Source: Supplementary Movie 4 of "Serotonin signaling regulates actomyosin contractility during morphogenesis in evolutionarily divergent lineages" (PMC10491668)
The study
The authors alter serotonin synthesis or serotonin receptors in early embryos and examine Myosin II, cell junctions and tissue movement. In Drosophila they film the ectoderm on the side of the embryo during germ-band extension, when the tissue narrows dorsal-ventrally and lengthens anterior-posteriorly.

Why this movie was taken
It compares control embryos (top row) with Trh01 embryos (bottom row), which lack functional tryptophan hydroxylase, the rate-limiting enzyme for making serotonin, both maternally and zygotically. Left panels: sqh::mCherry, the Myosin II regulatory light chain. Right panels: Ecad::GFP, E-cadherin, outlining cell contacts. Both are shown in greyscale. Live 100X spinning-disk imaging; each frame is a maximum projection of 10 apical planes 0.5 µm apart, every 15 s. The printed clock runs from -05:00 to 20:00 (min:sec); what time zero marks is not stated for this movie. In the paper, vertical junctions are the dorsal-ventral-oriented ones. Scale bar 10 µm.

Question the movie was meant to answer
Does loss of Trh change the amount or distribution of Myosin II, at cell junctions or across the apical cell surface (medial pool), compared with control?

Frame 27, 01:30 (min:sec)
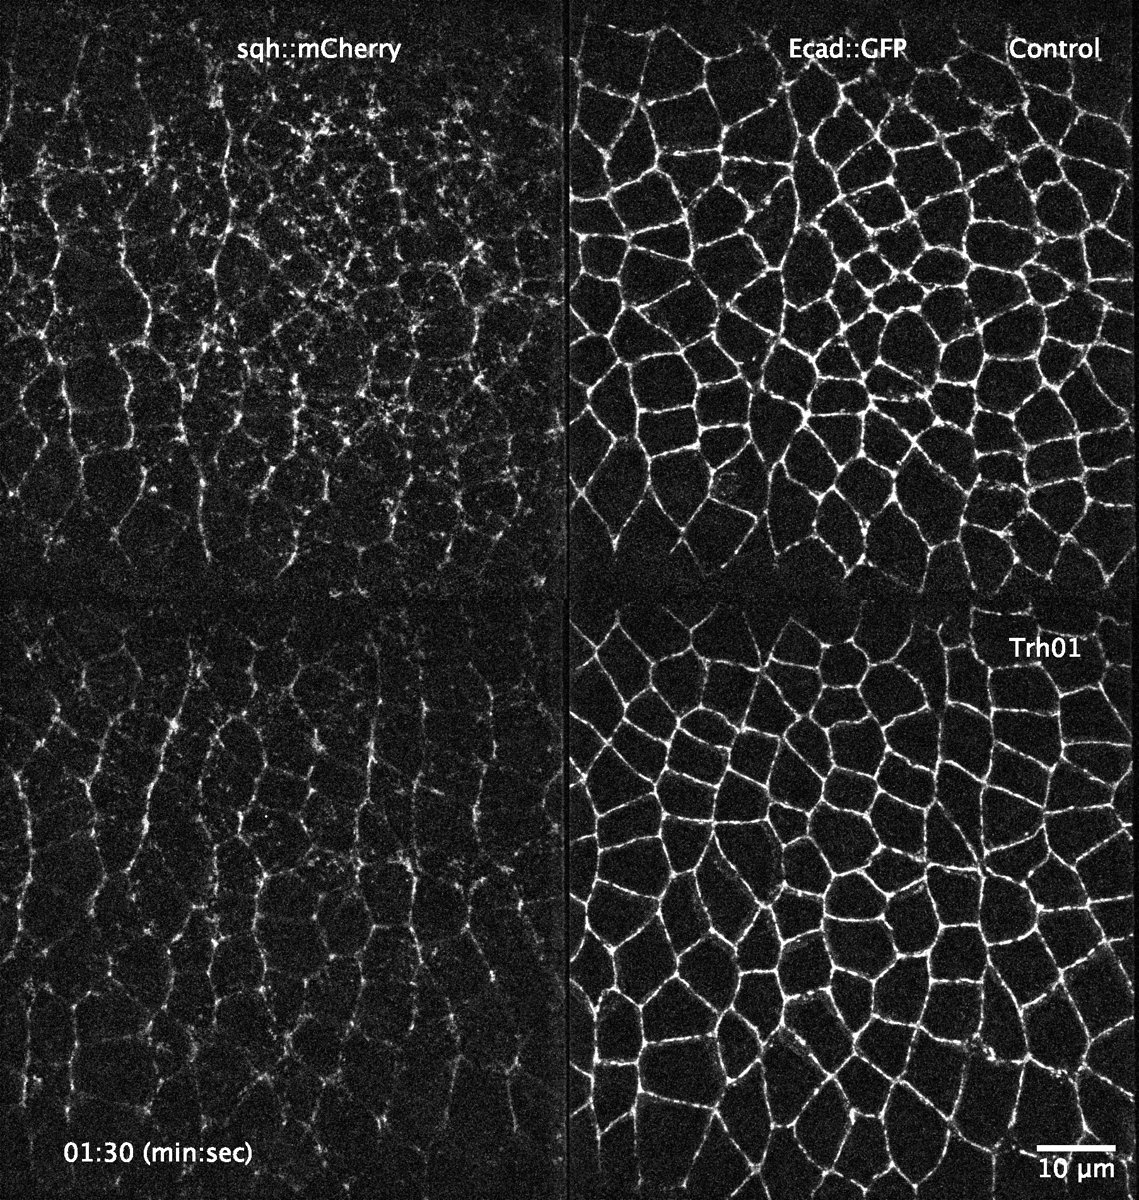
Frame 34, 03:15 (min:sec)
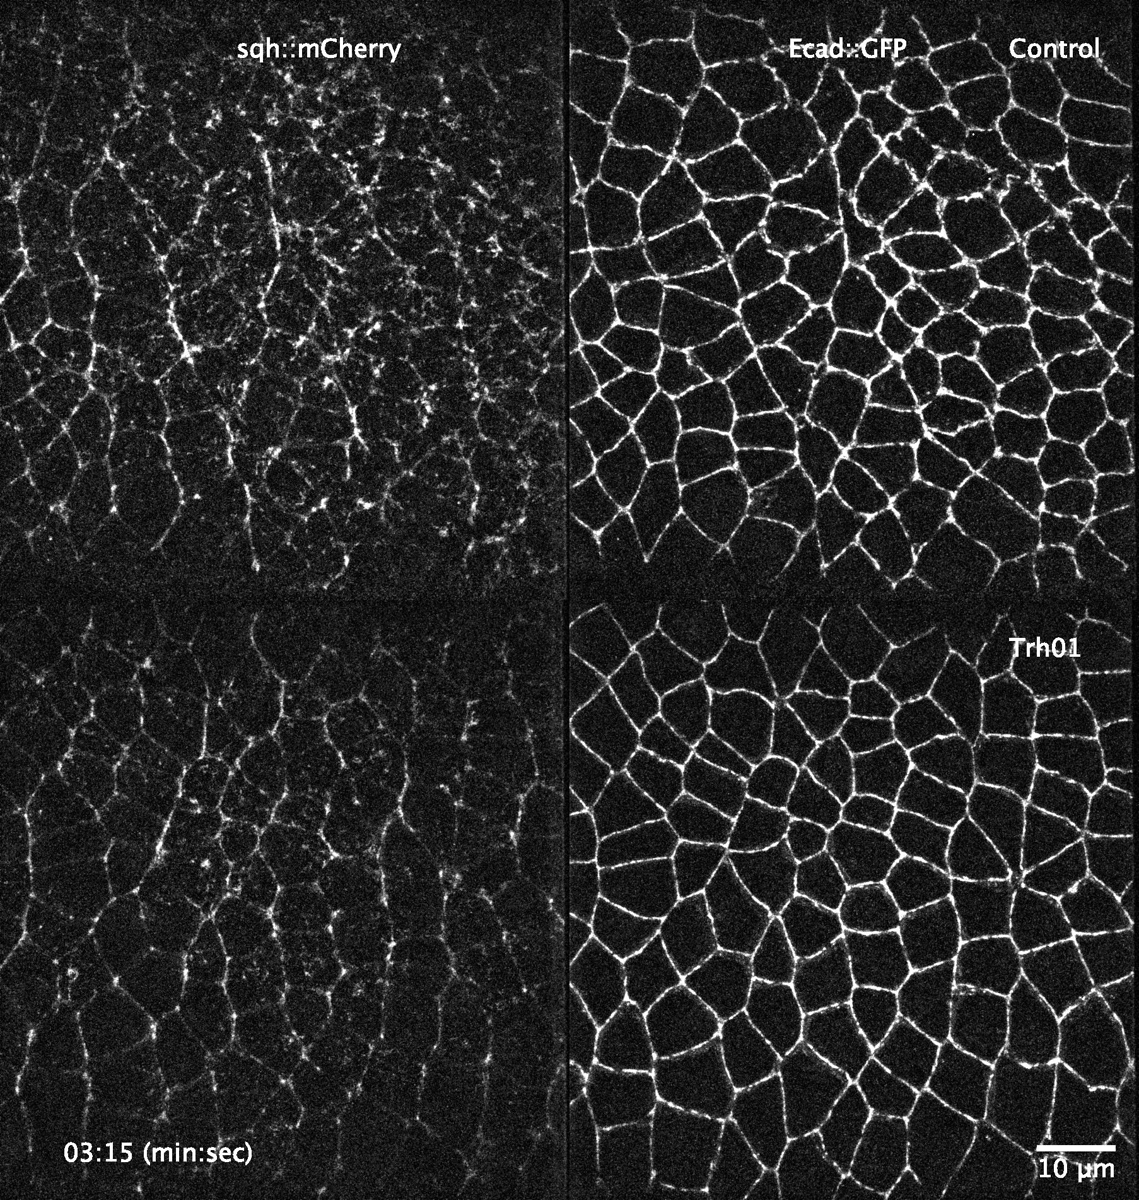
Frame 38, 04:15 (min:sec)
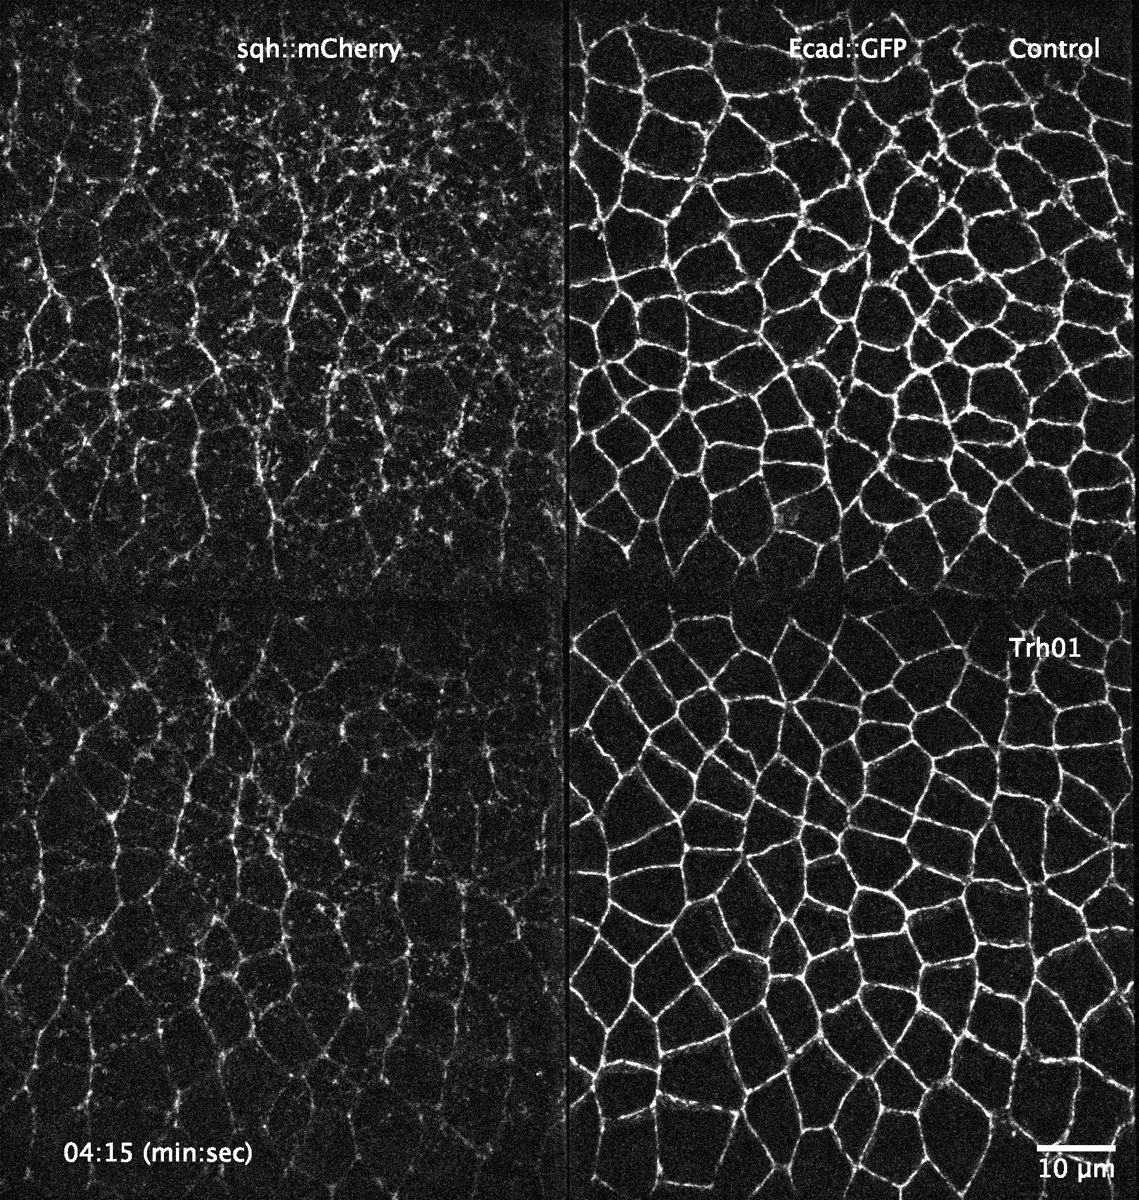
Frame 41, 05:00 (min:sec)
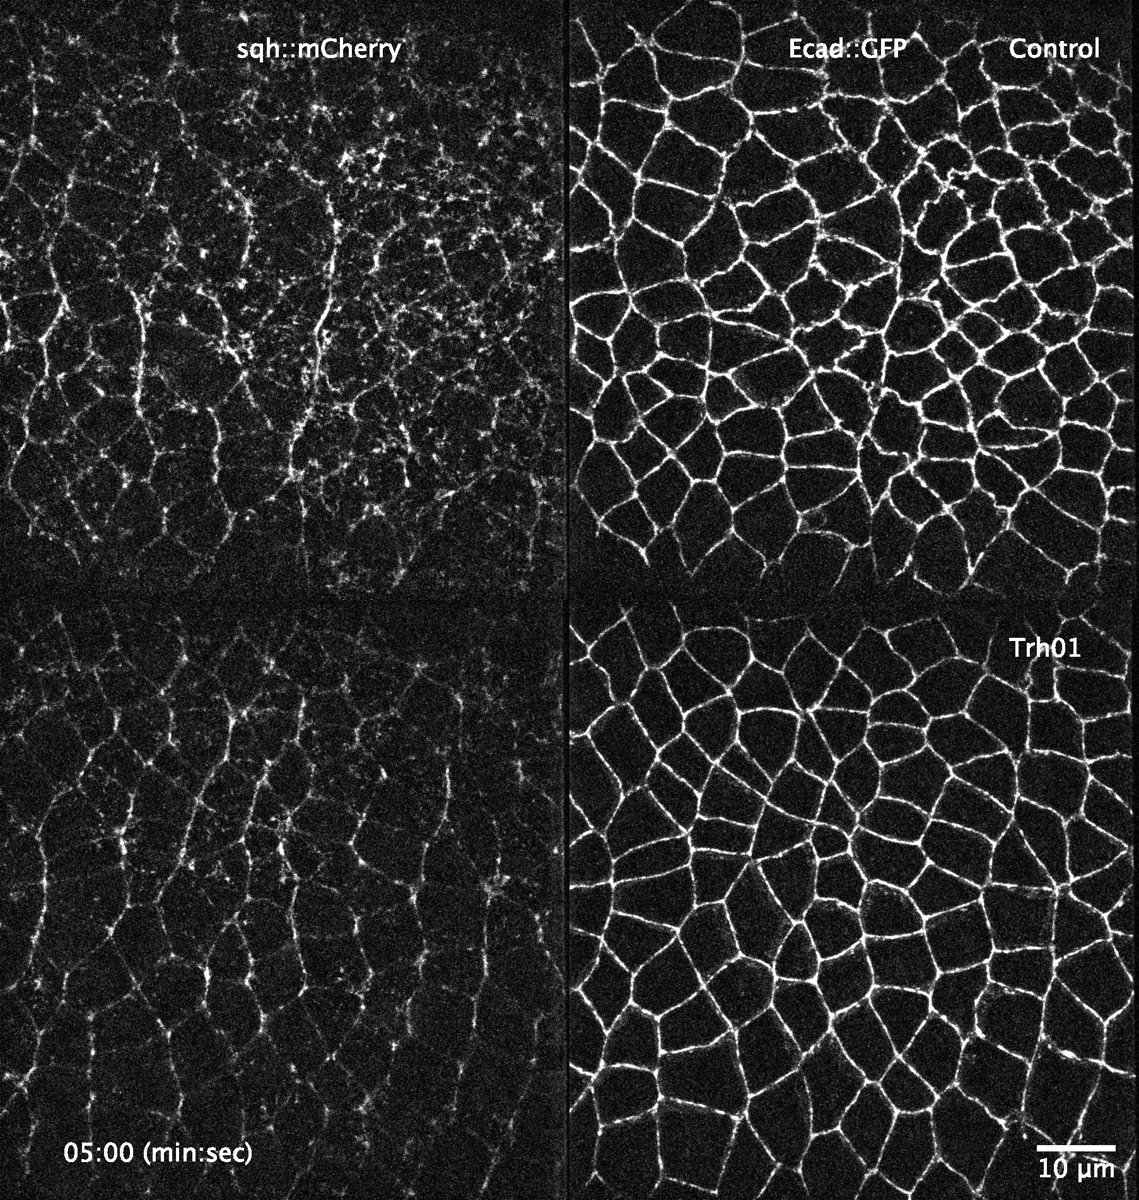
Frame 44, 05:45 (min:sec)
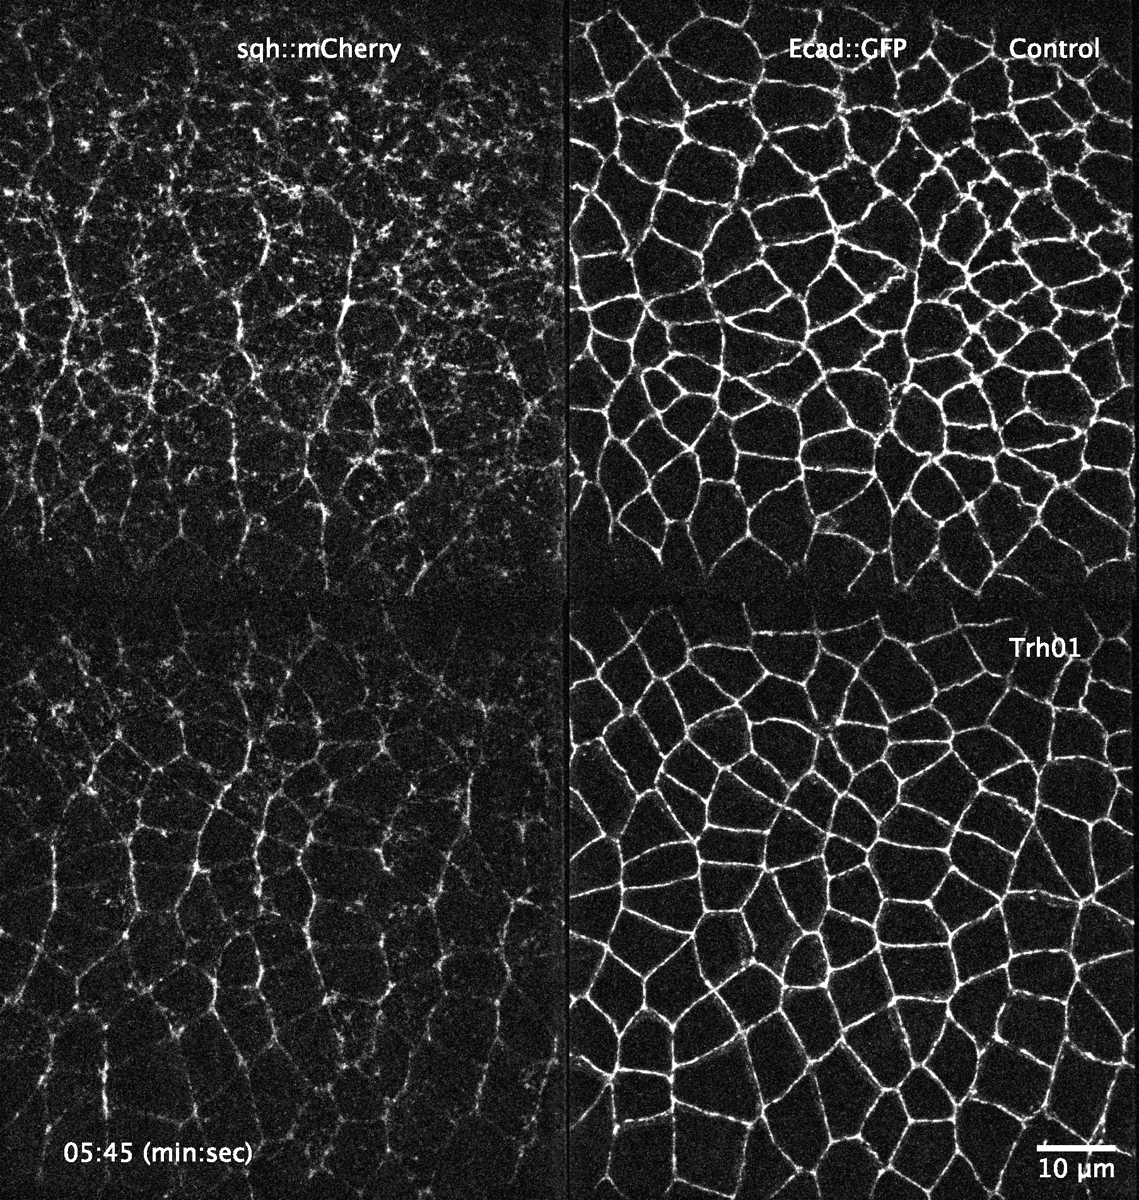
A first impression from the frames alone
Trh01 separates the two myosin pools: the medial network stays weak while polarised vertical cables recover. Seen: the control builds a dense medial sqh meshwork from about 00:00. Trh01 shows only isolated, short-lived medial foci, yet its vertical cables persist, start fainter than control and approach control level late. Established: GPCR and Rho1 inputs to medial and junctional myosin can be regulated separately in this tissue. Inference: serotonin synthesis may set the gain of medial recruitment, with a weaker or only early effect on junctions. The late junctional catch-up is the less expected part, because a uniform loss of contractility should keep both pools low.

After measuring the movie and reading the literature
Without serotonin, central myosin drops, junction myosin stays
In the one pair of embryos filmed, the fly embryo that cannot make serotonin has about half the usual myosin across its cell tops but nearly normal myosin at its cell borders, as the source paper reports; the borders also start somewhat faint and catch up, which this single pair cannot tell from ordinary differences between embryos.

What could not be tested comes first: the movie holds one control and one Trh01 embryo, no other opened movie shows Trh loss alone, and nothing here tests cause.

In the extending fly ectoderm, Myosin II forms a pulsing meshwork over the cell top and cables along dorso-ventral junctions. The first reader saw the meshwork stay weak without serotonin synthesis while the cables persisted, started faint and caught up. In this pair, the pixels agree. Medial signal is 0.41-0.59 of control in 5 of 5 time blocks. Bright foci are fewer, 12-53 against 99-194 per frame, and shorter-lived, although chance linking was not corrected. The meshwork is not wholly absent; it rises throughout.

Vertical cables go from 0.86 to 1.12 of control. All 10 versions of the measurement rise. I expected this to be an artefact of meshwork overlying control junctions and of large dim cells entering the field. The tests said otherwise: subtracting meshwork removes about half the early gap, and excluding large cells leaves 0.86 to 1.08. In the brightest band, Trh01 only approaches control, 0.84 to 0.97.

The split itself is not a delay. At 6 of 6 matched junction levels Trh01 lags by 0.5-2 minutes and still has 0.41-0.52 of the medial signal. A uniform loss of contractility does not fit either. The small lag could, however, produce the early junction deficit.

Related movies support part of this. Medial signal is reduced in 4 of 4 other serotonin-pathway loss panels, but junctions end near normal in only 1 of 4. Some facts count against specificity: two gain-of-function panels also have medial signal 10-25% below their control, other genotypes show rising junction ratios, and the Trh01 medial/junction ratio slightly overlaps the lowest controls. Pair-to-pair variation is therefore appreciable.

The source paper carries the main result. It reports a specific medial reduction with no significant junctional change, citing this movie, in 7 control and 10 Trh01 embryos. Its medial reduction looks smaller, about 15-30% by eye. It suggests serotonin-independent signalling or another ligand at junctions. The junction plot has no time axis, so the catch-up is neither shown nor refuted by what I could view. Kale 2018 found the same medial-only loss after RhoGEF2 knockdown in this tissue (PMC6258672).

So the core is already published. What remains is a modest early junction deficit in one embryo pair, most simply read as timing or embryo variation. Junction time courses in the authors' 17 embryos would decide.

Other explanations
Uniform fall in contractility or reporter: medial 0.41-0.59 against vertical 0.86-1.12 speaks against it; 3%.
Developmental delay alone: medial is still 0.41-0.52 at 6 of 6 matched junction levels; 5% for the medial loss, but a 0.5-2 min lag can account for the early junction deficit.
Field position: lower-field-only and brightest-band tests keep both effects; cells were not tracked to a common landmark, so it may contribute; 10%.
Focus or depth: Ecad is 0.91-1.07 of control; 5%.
Max-projection overlap: explains about half of the raw early junction gap, not all.
Real early serotonin effect on junctions that is later compensated: allowed by 10 of 10 measurement versions, but 1 pair, no replicate time course, and similar drifts in other genotypes; 20-25%.

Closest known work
PMC10491668 (source, opened): same genotype, same medial/junction split, same suggested explanation. Left over: the early junction deficit and catch-up, unreplicated.
PMC6258672 (Kale 2018, opened): nearest other paper; RhoGEF2-RNAi lowers medial but not junctional Myosin II in the same tissue, and G-alpha-12/13 overexpression raises medial only. Same split, no serotonin, no time course of junction recovery seen in the passages read.
PMC4915814 (opened): interface Myosin II rises from the start of extension in wild type; no Trh.
PMC11081494 (not opened; listing only): mesoderm pull and ectoderm Myosin II.

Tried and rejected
My earlier claim that the junction catch-up is mostly an effect of overlying medial signal and field composition: rejected as a full account by a check. My earlier claim that Trh01 medial/junction ratios lie below all controls: withdrawn, ranges slightly overlap. A cross-movie pass that included the printed clock was replaced by a masked one. Supplementary Movie 3 registers poorly (correlation 0.22), so its junction values were not used. Absolute intensities were not compared between movies. Focus lifetimes were measured without a correction for chance linking.

